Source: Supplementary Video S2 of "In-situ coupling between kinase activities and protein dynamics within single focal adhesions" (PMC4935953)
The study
The authors target FRET biosensors for the kinases Src and FAK to focal adhesions (FAs) in MDA-MB-231 human breast cancer cells, and film live cells as they attach to fibronectin-coated glass, to compare kinase activity with FA dynamics.

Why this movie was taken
It is the inhibitor test of the FAT-Src biosensor. The cell expresses FAT-Src (ECFP and YPet flanking a Src SH2 domain and a Src substrate, with the FA-targeting domain of FAK) and was pretreated with the Src family kinase inhibitor PP1 (10 µM, 1 h). A separate movie shows a cell without PP1. Single panel, labelled ECFP/FRET Ratio: colour shows the ratio, cool colours low and warm colours high; a higher ratio reports more Src activity. Wide-field imaging, 100x objective. The printed clock runs from 0.0 to 90.8 min over 61 frames (about 1.5 min apart if evenly spaced). No scale bar in the frames.

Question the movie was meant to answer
In a PP1-pretreated cell, how do the ECFP/FRET ratio, cell shape and area, and FAs behave over time after the cell is placed on the glass?

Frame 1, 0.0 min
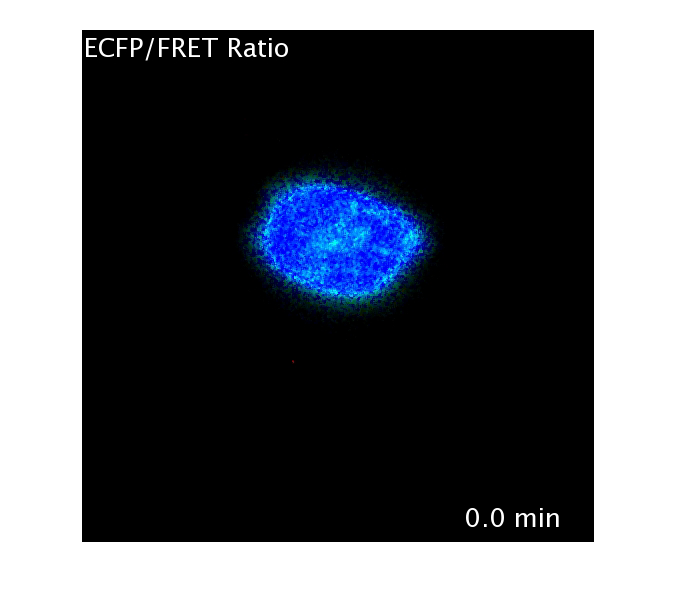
A human breast cancer cell is beginning to attach to fibronectin. Normally, integrins bind the fibronectin and cluster, recruiting talin, paxillin and FAK into focal adhesions. FAK autophosphorylated at Tyr397 docks Src, and the pair phosphorylates paxillin and p130Cas, driving Rac-dependent protrusion and adhesion turnover as the cell spreads. The FAT domain carries the biosensor to these adhesions. When Src phosphorylates the sensor's substrate, the neighbouring SH2 domain folds onto the phosphotyrosine, FRET falls and the ECFP/FRET ratio rises. PP1 blocks the ATP pocket of Src family kinases, so the experiment asks whether the ratio stays low, and whether the cell can still spread and build adhesions without that activity.

At this point the cell is compact and barely spread, an oval with one blunt corner and no lamella or separate adhesions visible. The ratio is low throughout, about a tenth of the way up the display scale, consistent with inhibited Src. Few engaged integrins could also contribute, but the untreated cell in the companion movie already reads near mid-scale when it is just as round and unspread, so early attachment alone does not explain so low a value, if the two displays share a scale. The slightly higher values at the margin and centre are modest; the outer fringe is probably out-of-focus light from a still-thick cell, where a weak signal makes the ratio unreliable.

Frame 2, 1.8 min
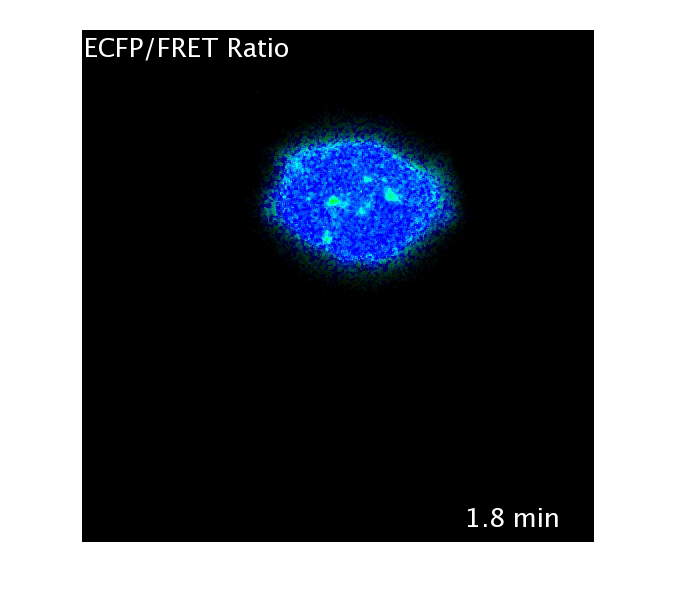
The cell has not begun to send out a lamella, though its outline is fuller: it is rounder and about 17% larger than at the start, from early settling onto the fibronectin or a change of focus. Its whole body has moved by roughly a third of its own height, with no protrusion leading the way. Crawling would need protrusion and new adhesions on one side, and a shift this large in under two minutes is fast for that. The cell could have slid on few integrin-fibronectin bonds, or the stage moved; no fixed landmark separates them.

The FAT-Src ratio remains low across most of the cell, so Src activity has not risen generally. A few small interior patches now read moderately higher. They could be local residual Src activity at early contacts or on internal membranes, since inactive Src sits on perinuclear endosomes and Golgi in other cells (PMC4750819). Equally, refocusing or movement between the two exposures could produce them. They are not clearly focal adhesions, and whether they persist will help decide.

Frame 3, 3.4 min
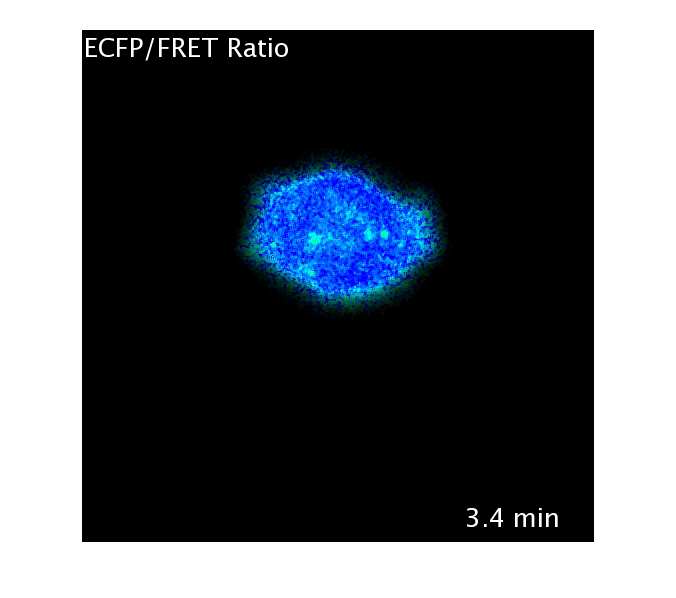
The PP1-treated cell still has not begun to spread, and its apparent shift reverses: the whole body moves back by about a quarter of its height, sideways component included, to almost where it started, with unchanged area and no leading lamella. A loosely bound cell that slid would hardly be expected to retrace its path, so movement of the stage or field is now the likelier cause, and the jump says little about how firmly the cell is held. At least three of the higher-ratio patches move with it and keep their spacing, which also argues against rolling.

The patches' persistence makes random noise unlikely. If the field moved, they could be either early contacts or internal membranes. They read slightly lower now, a change too small to interpret.

The margin becomes a little concave beside one blunt end, perhaps the cortex beginning to deform, but without clear protrusion. The FAT-Src ratio stays low overall, with only a slight, diffuse lift in the centre and ends, so no sustained Src activation is evident and no focal adhesions are resolved.

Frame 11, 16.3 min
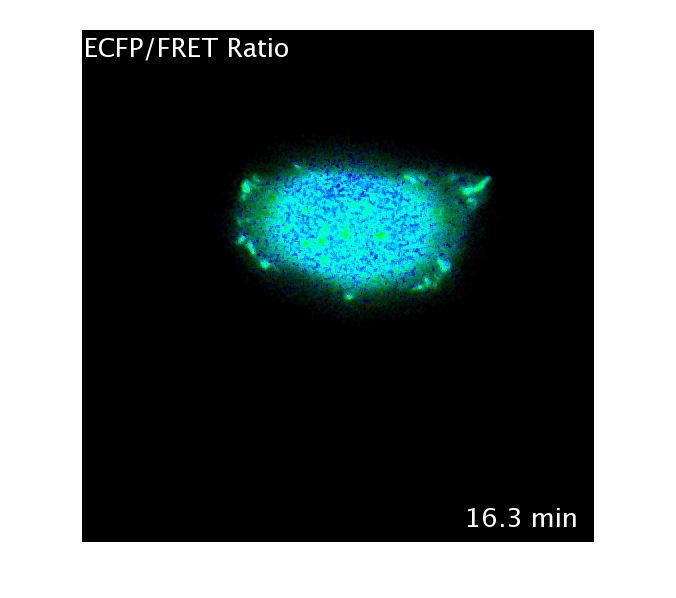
The PP1-treated cell has now built focal adhesions and is spreading. FAT-Src gathers first at the corners by 5 to 8 min, then in discrete plaques around the rim, with a thin skirt of lamella at both ends. Several plaques hold nearly the same positions, so the cell is anchored; a brief sideways jump at 13 min carries plaques and body together and mostly reverses, so it is the field that moves, as it probably was before. Area is now roughly 40 to 50% above the start while the central body stays thick. One corner adhesion lengthens into an outward-pointing streak, probably under actomyosin tension. Integrin clustering can evidently begin with little reported Src activity; in spreading MCF10A cells, blocking Src family kinases delays the later recruitment of vinculin (PMC10435235).

The ratio climbs through the whole cell, from about a tenth to about a quarter of the display scale, fastest before 10 min and slowing afterwards. Adhesions read somewhat higher than the body, but so does the thin cytoplasm beside them, so this is not an adhesion-specific signal. Integrin engagement may be raising residual Src activity; flattening or YPet bleaching could contribute to a rise shared by the cell body. The interior patches change number and spacing, favouring mobile internal membranes over fixed contacts.

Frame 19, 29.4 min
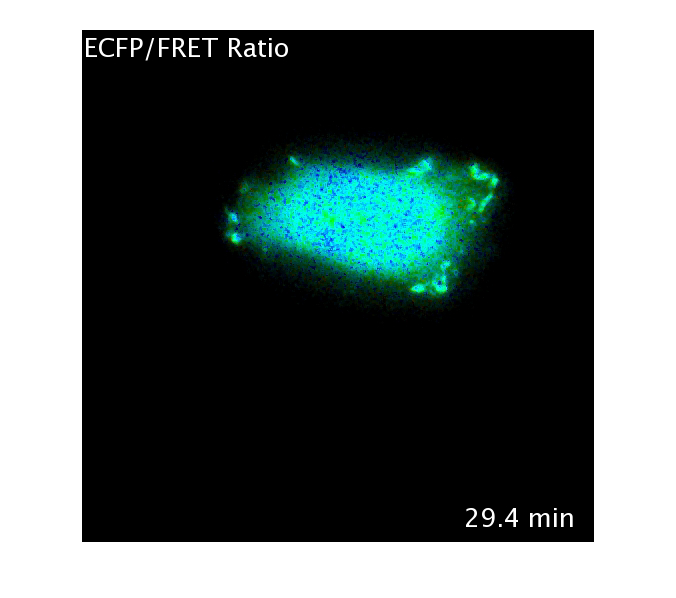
The PP1-treated cell is polarising by redistributing its adhesions, with little net gain in area. Adhesions are lost along the flank and one end: the lone plaque on the lower flank goes by about 21 min, a neighbour toward the narrowing end shrinks and is gone by 29 min, and the upper plaque there fades. The unsupported margin draws in, probably pulled by cortical actomyosin, leaving that end held mainly by two plaques. At the opposite end, the single streak gives way to several plaques in a thin lamella and the other corner's cluster consolidates, so the cell becomes a wedge.

Adhesion turnover is therefore not abolished. Residual Src activity could contribute, but tension or microtubule-driven disassembly could also remove plaques.

The ratio creeps up in the cell body until about 25 min and then levels off, still about a quarter of the way up the scale. Plaques read no higher than the thin cytoplasm around them and show no surge, so forming adhesions bring no strong Src activation, as expected under PP1. Bleaching alone fits a rise that stops less well than a small residual response to attachment and flattening.

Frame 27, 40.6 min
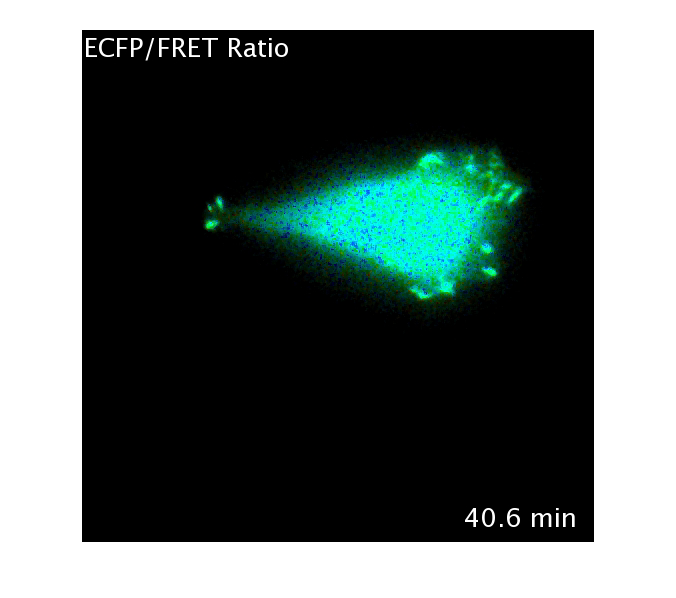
The PP1-treated cell is stretching between two anchored ends, which pull it into a teardrop. The last plaque on the upper flank vanishes between 31 and 34 min, and the freed margin draws in, probably under cortical tension, while the thick body shifts toward the broad end. The narrow end is not just a passive tail: thin streaks reach outward beyond the old pair of plaques by about 32 min and thicken into new plaques by 35 min, as the old pair fades almost away, so the tip ends up farther out. That requires local protrusion, probably filopodium-like, and fresh integrin engagement.

The broad end also advances. Two plaques appear in succession along its bare margin (about 31 and 36 min) and strengthen, while the leading corner's cluster becomes outward-pointing streaks, probably aligned by actomyosin pull. The two large flanking plaques persist. Length grows roughly 15%, but the waist narrows, so area falls slightly.

The ratio edges up only marginally in body and plaques alike and stays low to intermediate. New adhesions show no local surge, so PP1 appears to blunt Src signalling without stopping adhesion assembly or turnover.

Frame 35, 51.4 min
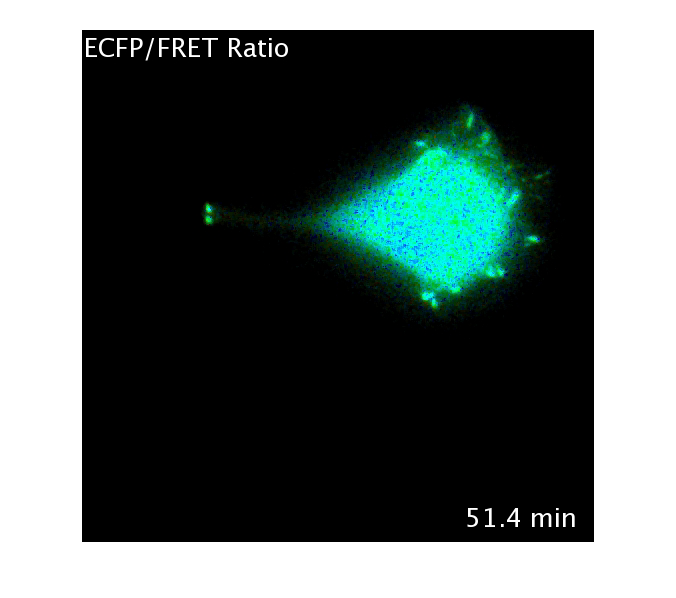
The PP1-treated cell now behaves as a migrating cell with a front and a rear. The narrow end has stopped advancing and serves as a trailing anchor: its plaques condense to two small spots that barely move, while cytoplasm drains from the taper, leaving a thin tether by about 45 min. Actomyosin contraction probably drives the body forward against this anchor. In other cells, blocking Src or FAK slows adhesion release, so the rear may be held by sluggish turnover, though tethers also occur without inhibitor.

At the broad end, a prominent streak stays in place as the body closes up to it, so this is real translocation. From about 47 min, new plaques appear beyond it and a fan of lamella pushes out at the upper corner, while one of the two plaques on the once-bare margin disappears.

The ratio remains low to intermediate, with no clear surge at new adhesions. Protrusion and adhesion renewal at the front therefore proceed without strong reported Src activation.

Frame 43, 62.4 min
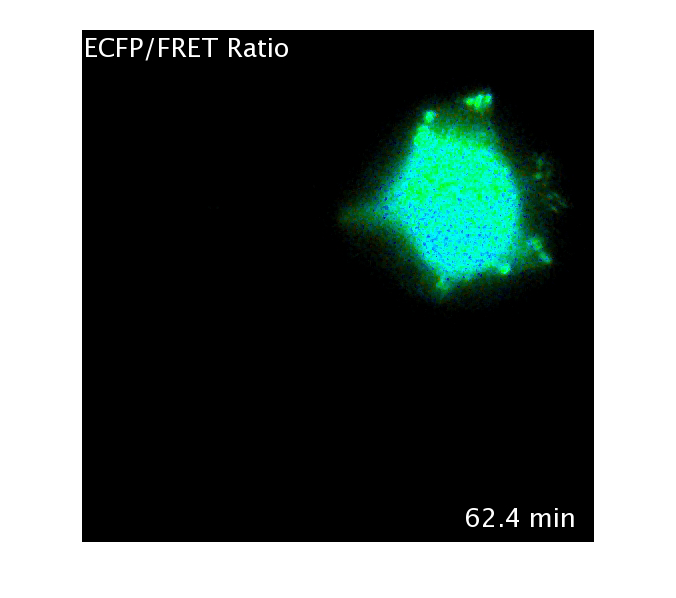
The PP1-treated cell has released its rear and pulled the tail in. One of the two trailing spots fades by 58.5 min, and the last lets go between 59.8 and 61.1 min. Most of the tether recoils by then, leaving a short stub that shortens further by 62.4 min. Such rapid recoil suggests stored tension, probably elastic and actomyosin-driven. Loss of one spot first suggests disassembly weakened the anchor, although force may have broken the final bonds. Rear release is therefore delayed at most, not blocked. The two plaques at the lowest corner lose about half their signal as the tether recoils and most of it by 62.4 min, as if they had been bearing part of its load.

The front is also being rebuilt: the prominent leading streak fades gradually from about 51 to 58 min, while weaker plaques form beyond it. At the upper corner the lamella fan broadens to about 56 min, then its advance stalls. Plaques appear at its edge and along the adjoining flank by 58.5 min, before the rear detaches, then strengthen. This fits protrusion being stabilised by integrin clustering under traction.

The FAT-Src ratio in the fan dips while the sheet advances (53 to 54 min) and climbs steadily as plaques form, ending above other thin regions. The body steps up only slightly at rear release after a long plateau. Residual Src activity tied to adhesion is possible, but movement between exposures and changing thickness could also contribute.

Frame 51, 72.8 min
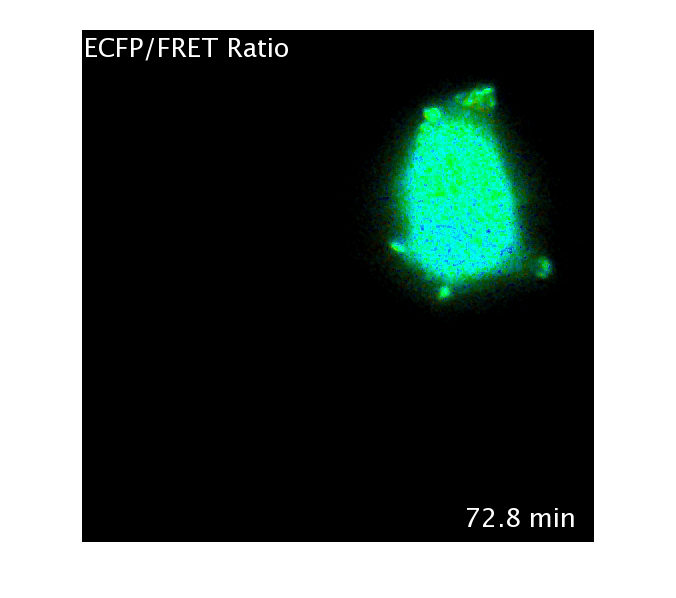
The PP1-treated cell loses its front-rear polarity and re-anchors along a new axis, roughly across its former path. The tail stub merges into the body by 66.3 min. The old leading edge does not give way at once: its outermost plaques shift slightly outward and even strengthen until about 67.6 min, then disappear one group after another and are gone by 72.8 min; a small plaque on the lower edge goes over the same minutes. Loss of rear tension could have favoured this, but a delay of some seven minutes fits ordinary turnover, or competition from the new anchors, at least as well.

The cell also probes its former rear side. Fine streaks emerge at the lower corner by 67.6 min; one condenses into a plaque while a neighbour fades, and the bottom adhesion, weakened at rear release, lengthens, then regains strength farther out. This resembles filopodia-like protrusions selectively stabilised by integrins. The upper plaques persist and enlarge, so the body stretches between the upper and lower anchors and narrows.

The ratio remains low to intermediate, slightly higher in the upper body. The new plaques show no surge, so adhesion renewal still proceeds without strong reported Src activation.

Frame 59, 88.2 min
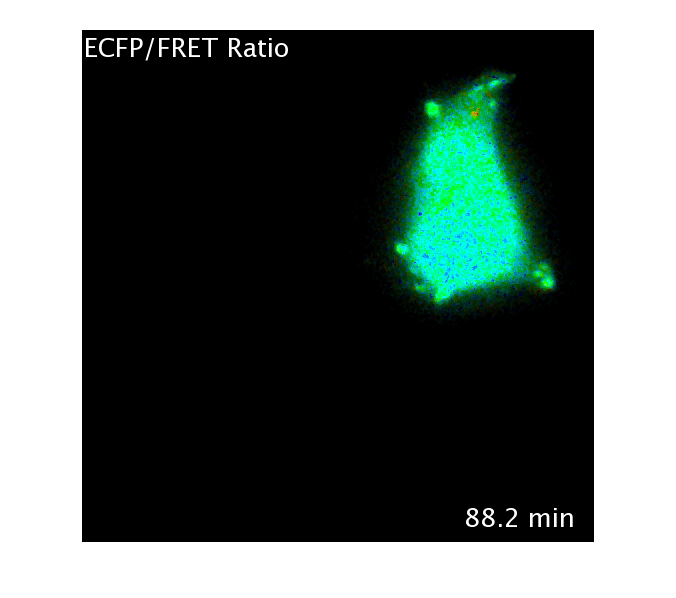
The PP1-treated cell stretches further along its new axis, anchored at both ends, and begins shifting its bulk toward the lower end. At the upper corner, plaques reorganise into an outward-pointing streak by about 78 min, on a protrusion that lengthens until about 83 min. The neighbouring plaque holds, while the upper body narrows and leaves a thin neck, probably squeezed by cortical actomyosin.

At the lower side corner, the cluster resolves into several plaques and the outermost strengthens from about 83 min. The body closes up to the elongated bottom plaque, and small plaques appear along a thin margin beside it by 88 min, suggesting a new front, though the upper protrusion leaves the polarity undecided. Margins between anchors stay straight or curve inward, as expected under tension.

The ratio stays low to intermediate with no surge at new plaques. A tiny high-ratio spot in the neck, hinted at by 86.9 min, lies off the plaques; it could be a vesicle or a thin-region artefact.

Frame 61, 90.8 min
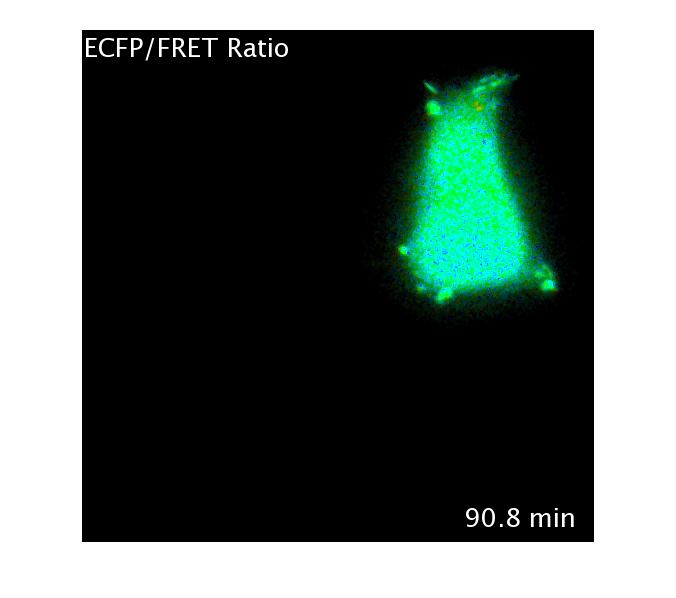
The PP1-treated cell is still making adhesions, and the newest one is at its upper end. A thin, outward-pointing streak appears beyond the upper plaque by 89.5 min and strengthens by 90.8, probably integrins clustering along a filopodium-like protrusion. The opposite upper corner's streak resolves into several roughly parallel ones, probably aligned with actin bundles. Meanwhile the lower end reorganises without advancing: the flank plaque shrinks, the inner plaques of the side corner fade while the outermost strengthens, and the small plaque beside the bottom anchor persists but does not grow. The body's bulk hardly moves. Pull is therefore shared between competing ends, with no clear front.

The high-ratio spot dims, then reappears nearer the tip, favouring a mobile vesicle over an adhesion, though thin-region noise remains possible.

The movie ends with the ratio about a third of the way up the scale and no surge at new plaques. Adhesion assembly, turnover and movement thus continued under PP1 with little reported Src activation, but the cell ends smaller than at its early peak, having kept only about a third of extra area over the start.

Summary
Integrins bind fibronectin and cluster with talin, paxillin and FAK into adhesions that carry traction. FAK-docked Src normally promotes their turnover and Rac-driven protrusion, and PP1 blocks Src family kinases. FAT-Src marks the adhesions, and its ratio rises when Src phosphorylates it.

The PP1-treated cell began compact, with a low ratio; its back-and-forth jump before 3.4 min was probably stage movement. Adhesions appeared at its corners by 5–8 min and around its rim by 16.3 min. Flank adhesions then disappeared while those at the two ends were renewed, giving a wedge by 29.4 min and a teardrop by 40.6 min. The cell moved forward against a trailing anchor, leaving a thin tether by about 45 min, and released it just before 61.1 min. It kept its old front until about 67.6 min, lost it by 72.8 min and re-anchored across its former path, ending stretched between competing ends at 90.8 min.

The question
Largely answered, for one cell. The ratio rises from about a tenth of the display scale to a quarter by 25 min, stays nearly flat to 60 min, steps up slightly at rear release and ends near a third. Plaques read higher than the thick body but no higher than thin cytoplasm beside them, so no adhesion-specific surge is seen. A rise that levels off fits bleaching alone poorly; weak residual Src activity or flattening could contribute. Area grows by roughly half by about 25 min, then falls by about 15%, as shape goes from oval to teardrop to a taper on a new axis. Adhesions form, elongate, disappear and are replaced throughout, so PP1 stops neither assembly nor turnover.

The untreated cell in the companion movie starts near mid-scale, climbs to the top and more than doubles its area, with many more plaques. Its early area gain, to about 16 min, is similar; the difference is that it keeps spreading. This supports PP1 lowering the ratio and limiting sustained spreading, assuming a shared scale. Whether turnover is slowed was not measured. Both movies print identical times frame for frame, so rates may be nominal, and adhesions under the thick body are hidden.

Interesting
First, the two lowest plaques lost most of their signal as the tether recoiled (59.8–62.4 min), while the outermost front plaques strengthened until about 67.6 min before vanishing. Rear tension may sustain some adhesions and not others. The timing is clear, but the cause is uncertain from one event. Cutting the tether by laser while measuring traction would test it.

Second, fine streaks appeared on the former rear side by 67.6 min; one became a plaque while its neighbour faded. Filopodium-like protrusions may be sampling fibronectin, with integrins stabilising some. I am moderately sure of the selection, less of the structure. Imaging actin, myosin-X and paxillin together, with and without formin inhibition, would help.

Third, the ratio in the upper lamella fan dipped as it advanced (53–54 min) and then rose as plaques formed at its edge, to 62.4 min, more than in other thin regions. This could be local residual Src activity following adhesion, or movement between exposures and changing thickness. I have low confidence. A sensor with its substrate tyrosine mutated to phenylalanine would separate these, and also test bleaching in the body.

